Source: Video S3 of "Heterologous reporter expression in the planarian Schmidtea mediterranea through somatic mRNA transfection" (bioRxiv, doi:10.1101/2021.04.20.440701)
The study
The authors deliver synthetic mRNA encoding a light-producing enzyme, nanoluciferase (Nluc), into cells and whole animals of the asexual flatworm Schmidtea mediterranea, and use luminescence to test for protein production. Luminescence needs a substrate but no excitation light, which these photophobic animals avoid.

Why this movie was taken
It tests time-lapse luminescence imaging in animals free to move. Animals were injected along the tail midline with Nluc mRNA (RPL15-sNluc2) mixed with the transfection reagent Trans-IT, and imaged from 4 h after injection. They were cut just in front of the injection site to reduce movement and placed in water containing the Nluc substrate fluorofurimazine. Grey level is detected light; there is no second marker. 10× air objective, EMCCD camera, 10 s exposure; the methods say 6 frames per min, the figure legend 1 per min. The movie is a montage, so more than one animal may appear in turn and the printed clock (seconds) may restart. Scale bar 200 µm.

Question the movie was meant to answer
What light, if any, can be detected in moving animals, where is it, and how does it change over time?

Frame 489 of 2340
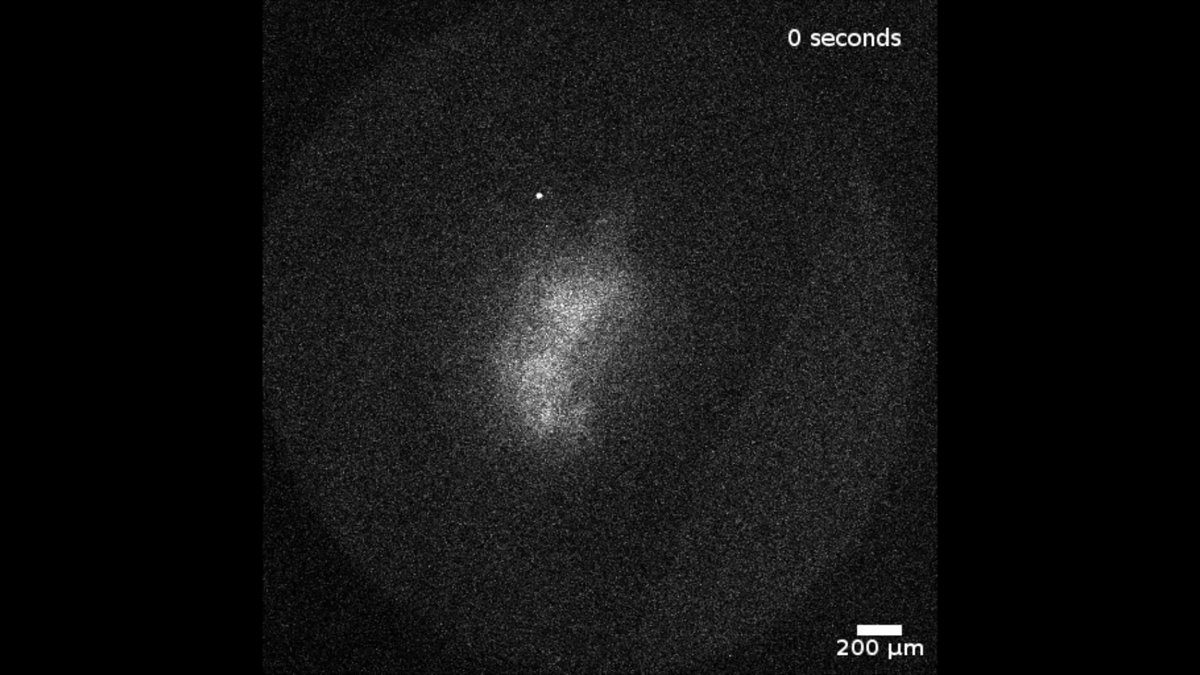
The system is a planarian tail fragment: a ciliated epidermis and body-wall muscle enclosing branched gut and a parenchyma packed with differentiated cells and neoblasts, the dividing stem cells. Planarians normally glide on ventral cilia and bend with muscle, and a cut fragment can keep moving without its brain. Trans-IT should help injected mRNA enter cells, where ribosomes can translate it into Nluc. The enzyme then oxidises fluorofurimazine using oxygen and releases light, without needing ATP. Light therefore reports active enzyme that substrate and oxygen can reach, not mRNA itself.

This animal is labelled worm 3. Worms 1 and 2, shown before it, each already emit at their own clock zero from one patch 0.5 to 0.6 mm long between two body margins, and carry it to the edge of view within about 230 s and out of it by 170 s. At its clock zero, about 4 h after injection, worm 3 also emits above background, so some cells have probably translated the mRNA. Its emitting region is roughly 1 mm long and 0.5 mm wide, with two stronger patches joined by weaker glow. This uneven pattern probably reflects where the injected mix spread and entered cells, though tissue thickness, folding or substrate access could also contribute. Scattering and movement during the 10 s exposure blur individual cells, so the cell types are unknown.

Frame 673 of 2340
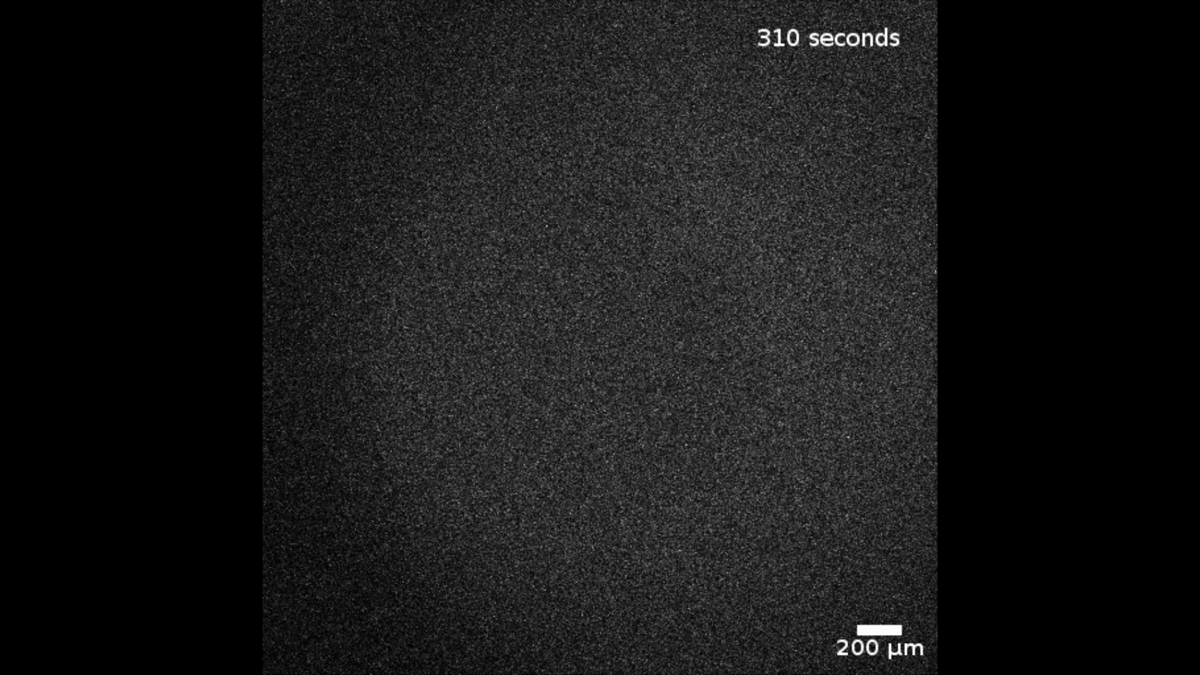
Worm 3 moves and reshapes while its cells keep making light, then carries the glow to the edge of view. Its path is intermittent: the glowing tissue shifts by about 0.25 mm in the first 50 s and nearly stops until 110 s. It advances about 0.4 mm by 150 s, briefly at 15 to 20 µm/s, turning and stretching from 1.0 to 1.1 mm as it goes. After creeping and pausing until 230 s it covers another 0.65 mm by 270 s at roughly 15 µm/s. That is far slower than the 1 to 2 mm/s gliding measured in intact planarians of another species [PMC9482365], and the bending and stretching suggest body-wall muscle contributes; cilia cannot be seen. A faint body margin about 0.9 mm to one side bends as the fragment turns.

The emitting region keeps its form through these changes, so the active Nluc is probably held in the injected tissue rather than spreading freely in the water. Output is nearly flat for 240 s, then the peak falls by about half between 250 and 270 s and is gone by 310 s while the tissue moves toward the field edge. A drop that abrupt, during fast travel, fits motion blur, depth change and exit better than substrate depletion. The remaining faint haze is probably background, including spontaneous substrate oxidation.

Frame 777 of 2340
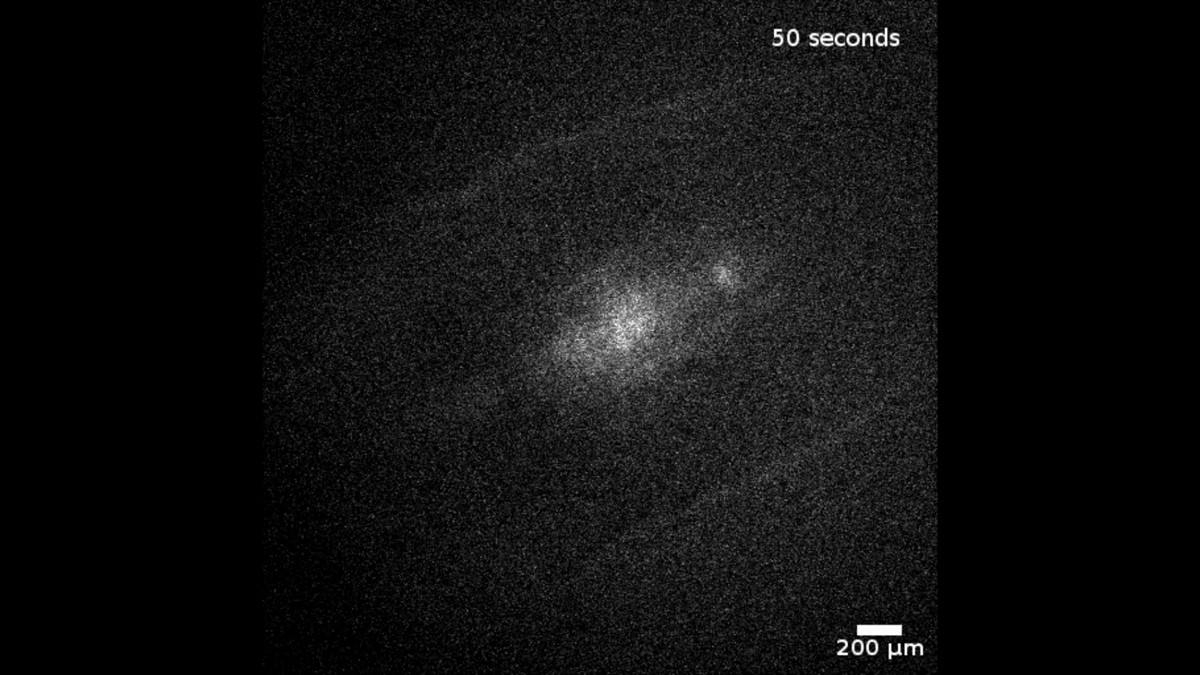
This is a different amputated planarian, worm 4, not the earlier fragment coming back, so its light is an independent case of probable Nluc translation. Most emission comes from one patch of tissue roughly 0.5 mm long. A smaller focus about 0.45 mm away and a fainter patch on the far side lie along nearly the same line. Two dim, roughly parallel lines about 1.7 mm apart flank this row. If they are the body margins, which their slight change in contour supports, the main patch sits near the midline, where the mRNA was injected. The margins may show because light scattered through the tissue escapes there, so they need not contain translating cells.

The main patch and small focus rock together rather than creep one way: they slip back by 50 to 100 µm by 10 s, move forward again by 20 s, then return about 70 µm by 50 s, keeping their spacing to within about a tenth of a millimetre. The tissue is therefore probably shifting as a unit, with active enzyme held in place and little net travel. Brightness shows no clear trend.

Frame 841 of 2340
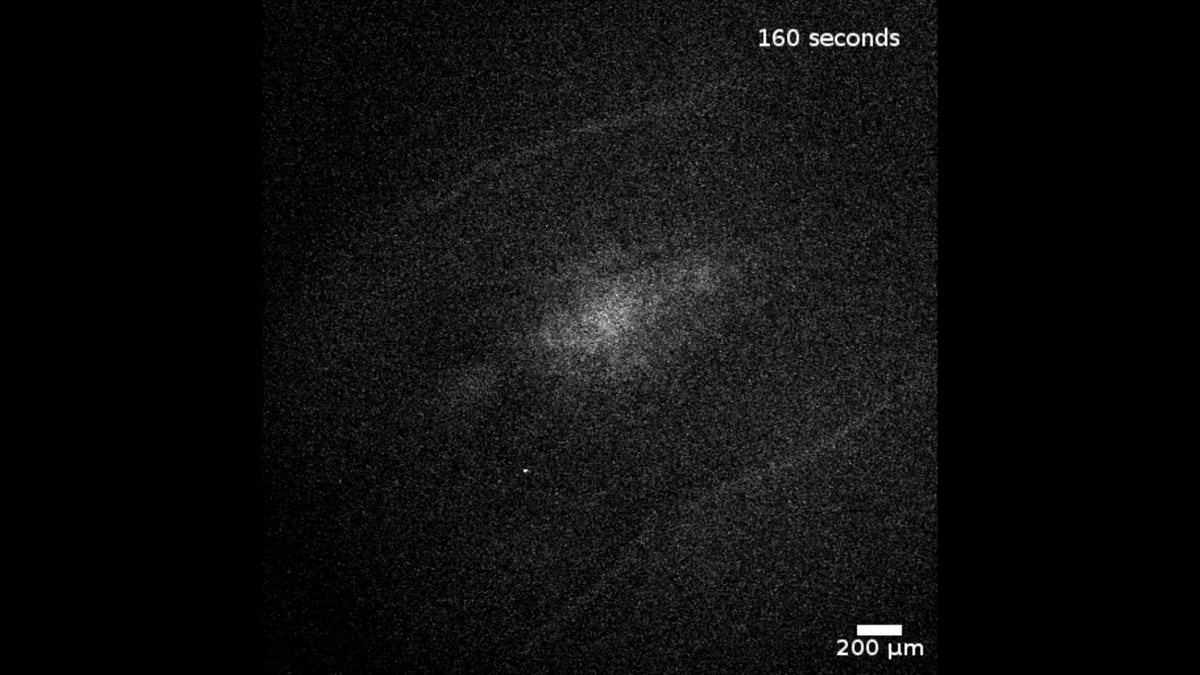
Worm 4 stays nearly in place, but its tissue is still moving. The main emitting patch and the small focus hardly travel from 50 to 80 s, then shift about 0.1 mm by 160 s, roughly 1 µm/s, still 0.45 to 0.5 mm apart. The fainter patch also remains, so Nluc activity is still held in separate tissue sites. The two flanking lines change their curvature between exposures, which strengthens their reading as flexible body margins. Body-wall muscle is probably adjusting posture, though cilia could contribute to the slow creep.

From about 100 s the main patch looks modestly dimmer, and by 160 s the small focus is fainter and less distinct. At this speed, drift during a 10 s exposure is too small to explain that; tissue shifting in depth or thickening over the focus is more likely. Local substrate or oxygen depletion could also lower the light, so the dimming need not mean that Nluc is being lost.

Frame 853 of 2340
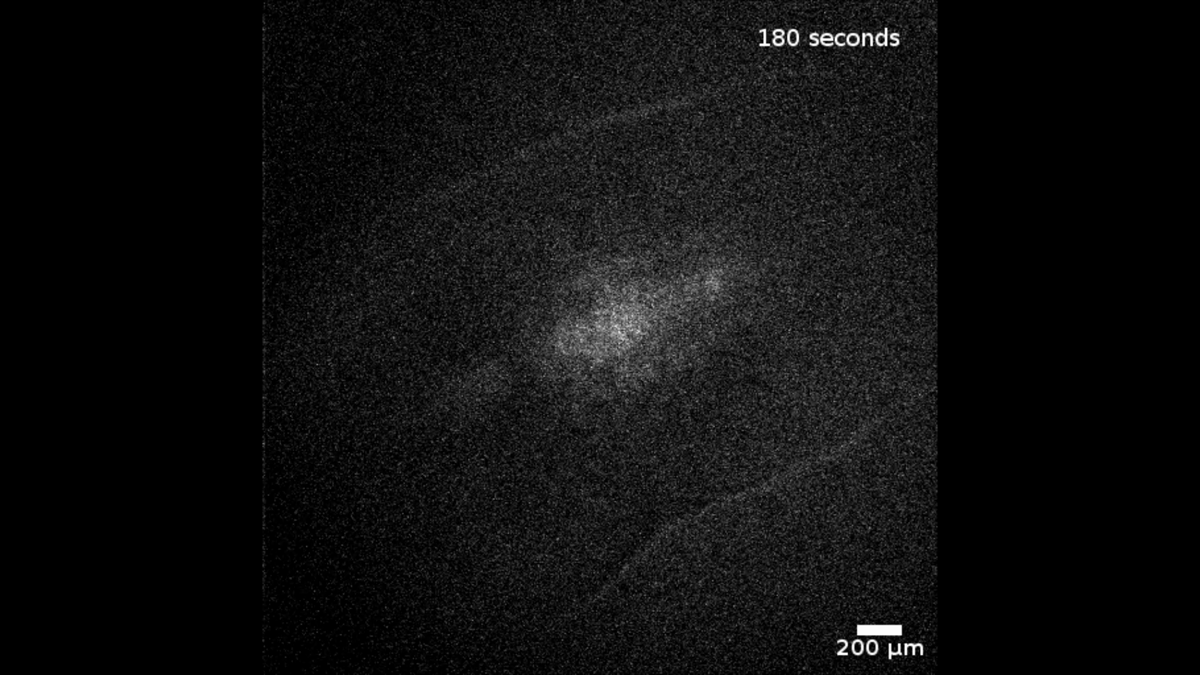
Worm 4 is making a small, uneven posture change while its Nluc-containing tissue keeps emitting. The main patch and small focus shift together by about 60 µm in 20 s, roughly 3 µm/s and somewhat faster than before, still about 0.45 to 0.5 mm apart. The shift partly undoes the drift of the previous minute, so the tissue is rocking rather than travelling. One body margin moves outward by a similar amount and develops a clearer bend, whereas the opposite margin hardly moves. The fragment is therefore probably not just gliding as a rigid sheet: body-wall muscle could be relaxing on one side or shifting the tissue within the body outline.

The small focus, faint at 160 s, is distinct again by 180 s. This recovery supports a change in tissue depth or overlying thickness as the cause of its dimming, and weakens the case for Nluc loss or substrate depletion there. The main patch shows no sustained change in output; the rise at 170 s spans nearly the whole field and reverses, so it is not evidence of new translation.

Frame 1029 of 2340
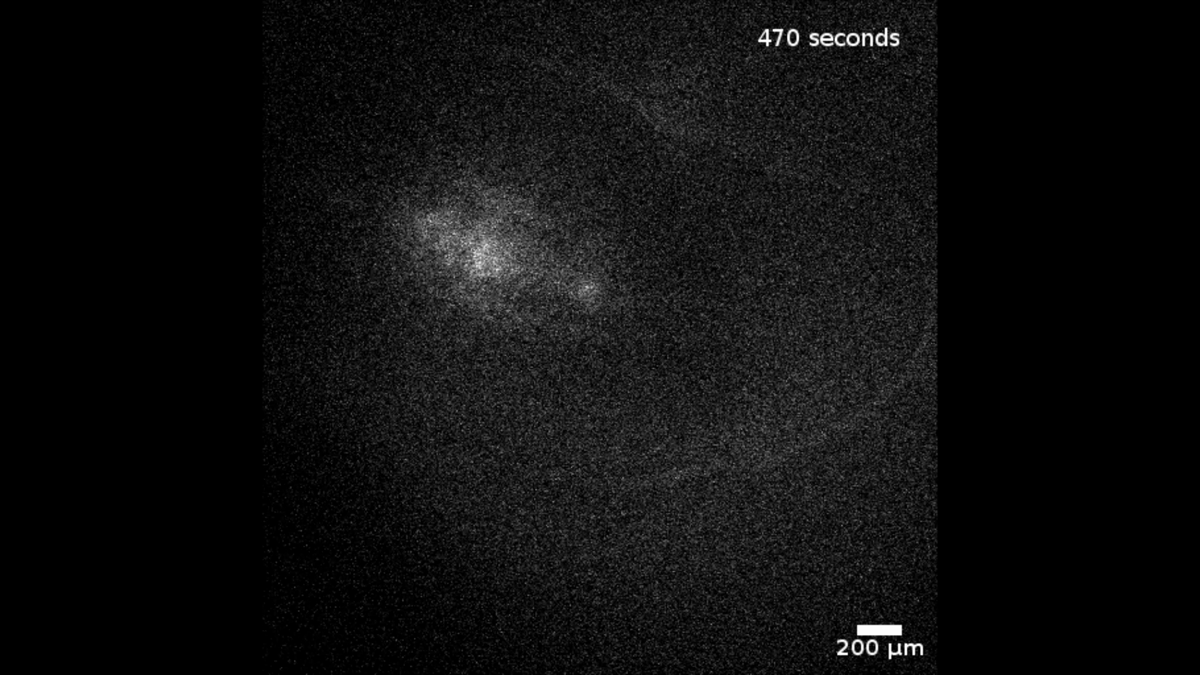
Worm 4 turns and creeps forward in bursts, and its body bends rather than rotating rigidly. From 180 to 220 s it barely moves. By 280 s the main patch has shifted about 0.35 mm (roughly 6 µm/s) and the row of emitting sites has turned by about 30°. The fragment then nearly stops until 370 s, before moving about 0.3 mm and turning further by 470 s. One body margin swings with the row and becomes kinked, while the opposite margin keeps nearly its old slope. Unequal body-wall muscle contraction on the two sides probably causes this, with cilia possibly aiding the creep.

The main patch and small focus separate slightly to about 0.55 mm at 280 to 320 s, then return to about 0.45 to 0.5 mm, consistent with tissue stretching and shortening around Nluc that stays in place. Both dim and blur during parts of this interval, yet are bright and compact by 470 s. This reversal favours changes in tissue depth or thickness over enzyme loss or substrate exhaustion.

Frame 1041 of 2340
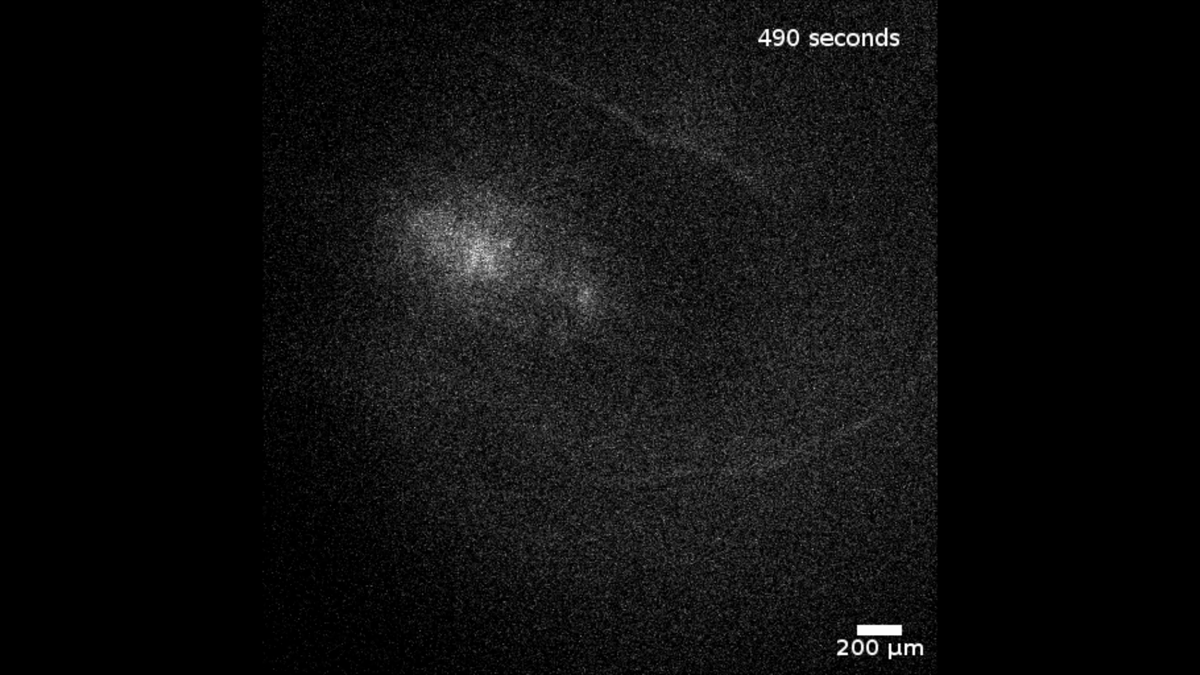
Worm 4 has almost stopped creeping but is still adjusting its posture around nearly stationary Nluc-containing tissue. In 20 s the main patch and small focus shift by only about 25 to 35 µm, 1 to 2 µm/s, and stay about 0.5 mm apart. Farther along the body, both margins swing in the same direction, the kinked one by roughly 60 to 110 µm and the opposite one by up to about 70 µm, and the margin that was kinked at 470 s becomes longer and straighter. Body-wall muscle is probably relaxing the local bend and swinging this part of the body sideways; a matching direction in both margins fits bending better than widening. A small roll of the body edge could also make the margin look straighter.

The small focus stays as compact as before and the main patch stays bright, so this posture change leaves the depth of the emitting tissue nearly unaltered. The rise at 480 s spans nearly the whole field and reverses by 490 s, so it does not indicate a burst of Nluc activity.

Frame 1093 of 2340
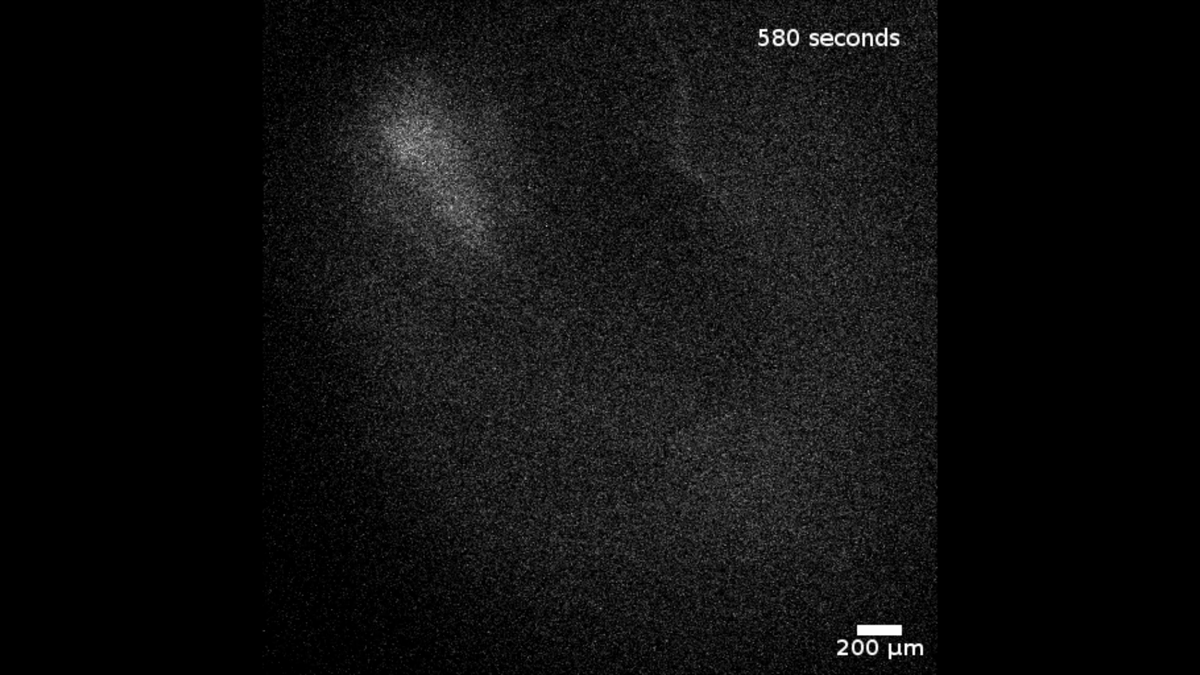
Worm 4 first shortens, then stretches and moves off in its fastest burst yet. From 490 to 520 s the main patch hardly travels, but its spacing from the small focus falls from about 0.5 to 0.4 mm. By 530 s one body margin curls inward, rounding that end. Longitudinal body-wall muscle is probably contracting there. By 560 s the spacing is nearly 0.6 mm and the fragment is leaving the rounded end behind. The main patch speeds up from about 15 µm/s to roughly 30 µm/s between 560 and 570 s, with the focus keeping pace, and both are slowing again by 580 s; the row turns by about 40°.

This shorten-then-extend sequence favours a muscle-driven push, though it happens only once here and cilia may contribute.

Both sites dim as the stretch begins, are dimmest at about 560 s, then recover partly while merging into a streak by 580 s. At peak speed tissue crosses about 0.3 mm per exposure, so motion adds to depth changes in spreading the light; Nluc loss need not be invoked.

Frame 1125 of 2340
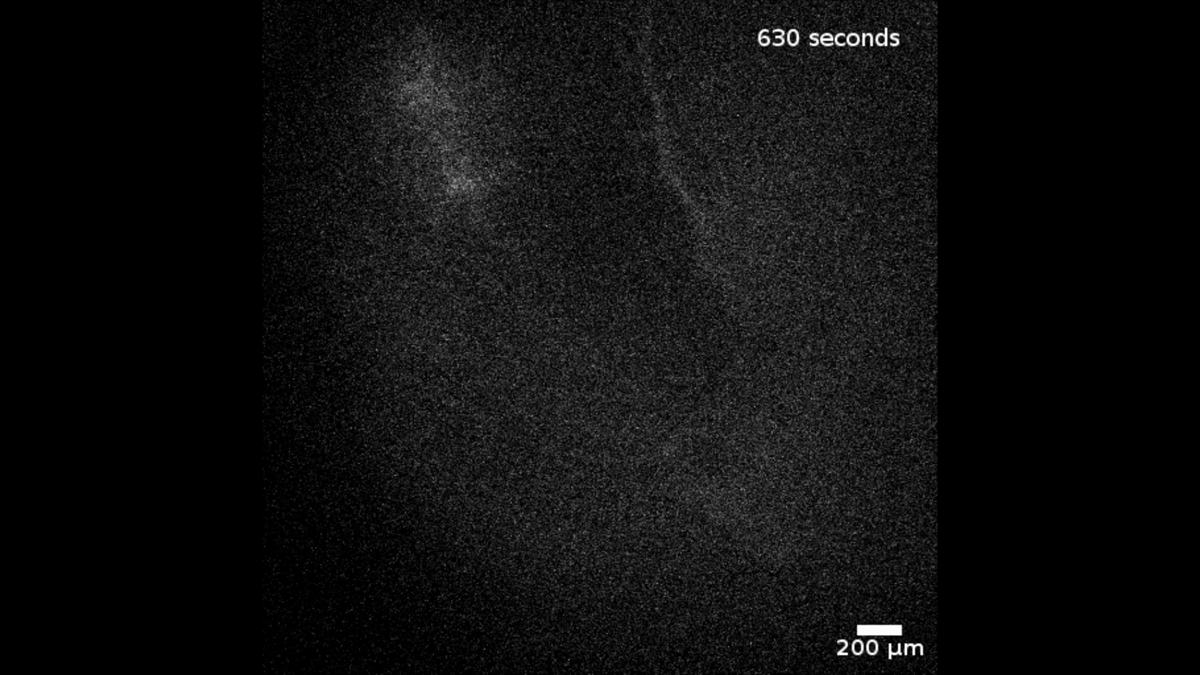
Worm 4's burst ends. The main patch covers 150 to 200 µm from 580 to 600 s (8 to 10 µm/s, down from about 30), then creeps at only a few µm/s, while the small focus hardly travels after 600 s. The row turns by only about 10 to 15° and its two sites remain roughly 0.45 mm apart. At 610 s one margin is wavy and continues around a rounded end, about 1.4 mm behind the small focus; by 630 s that margin is straighter and the end has faded. Body-wall muscle probably bunches the trailing body, then relaxes or lengthens it. If the Nluc sites lie near the cut, this end is probably the tail tip.

Tissue inside this margin looks darker than the outside, so pigmented tissue may be shading faint substrate glow in the water, in addition to any scattered light.

As motion slows, the small focus sharpens, supporting motion blur earlier. The main patch still dims to about half; depth or weaker light collection near the field edge could explain that better than general substrate depletion, because the focus persists.

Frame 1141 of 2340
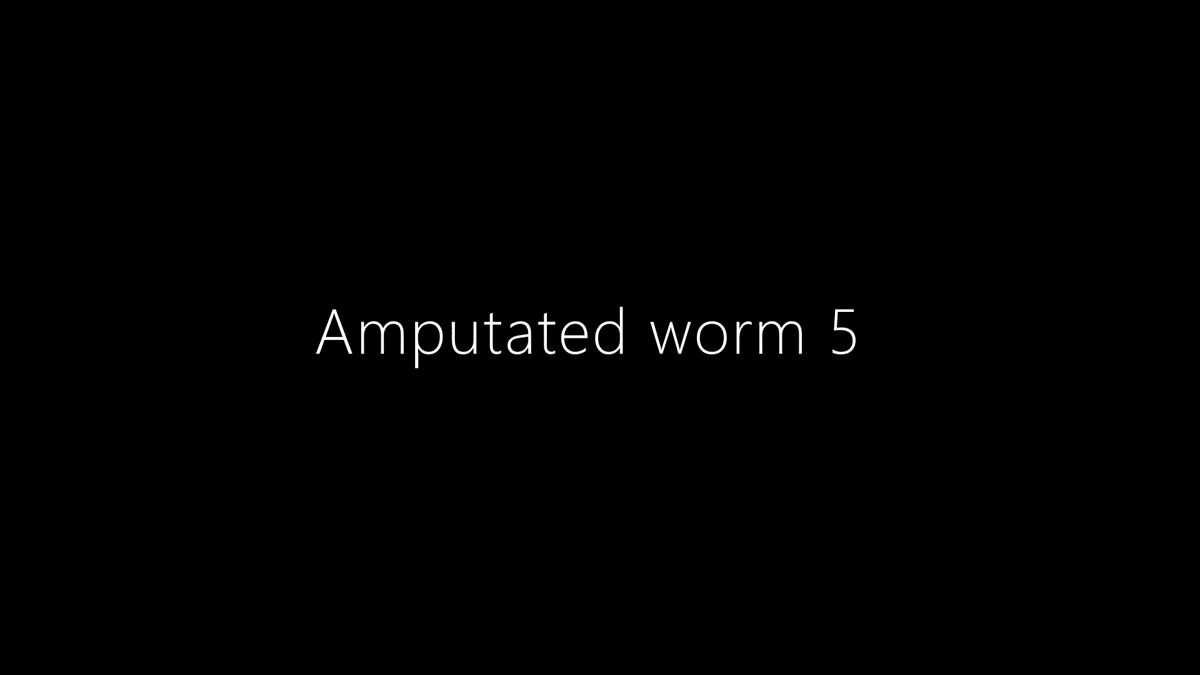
Worm 4's record ends here with its cells still emitting. At 630 s both Nluc sites remain above background, so the darkness that follows is a cut to a title card for "Amputated worm 5" and not loss of enzyme, substrate or oxygen. Over those 630 s the tissue kept enough active Nluc in place to be followed through rocking, creeping, bending and one fast burst. The light alone cannot say whether ribosomes were still making new enzyme or whether Nluc made earlier, a stable protein in other systems, was simply persisting.

The next sequence should show another amputated animal, so its light will be a further independent test. Emission again held in patches near the midline would support local uptake and translation around the injection, whereas a different pattern would probably reflect how the mRNA mix spread in that animal. Brightness differences between animals could also come from injected dose, tissue depth or substrate entry.

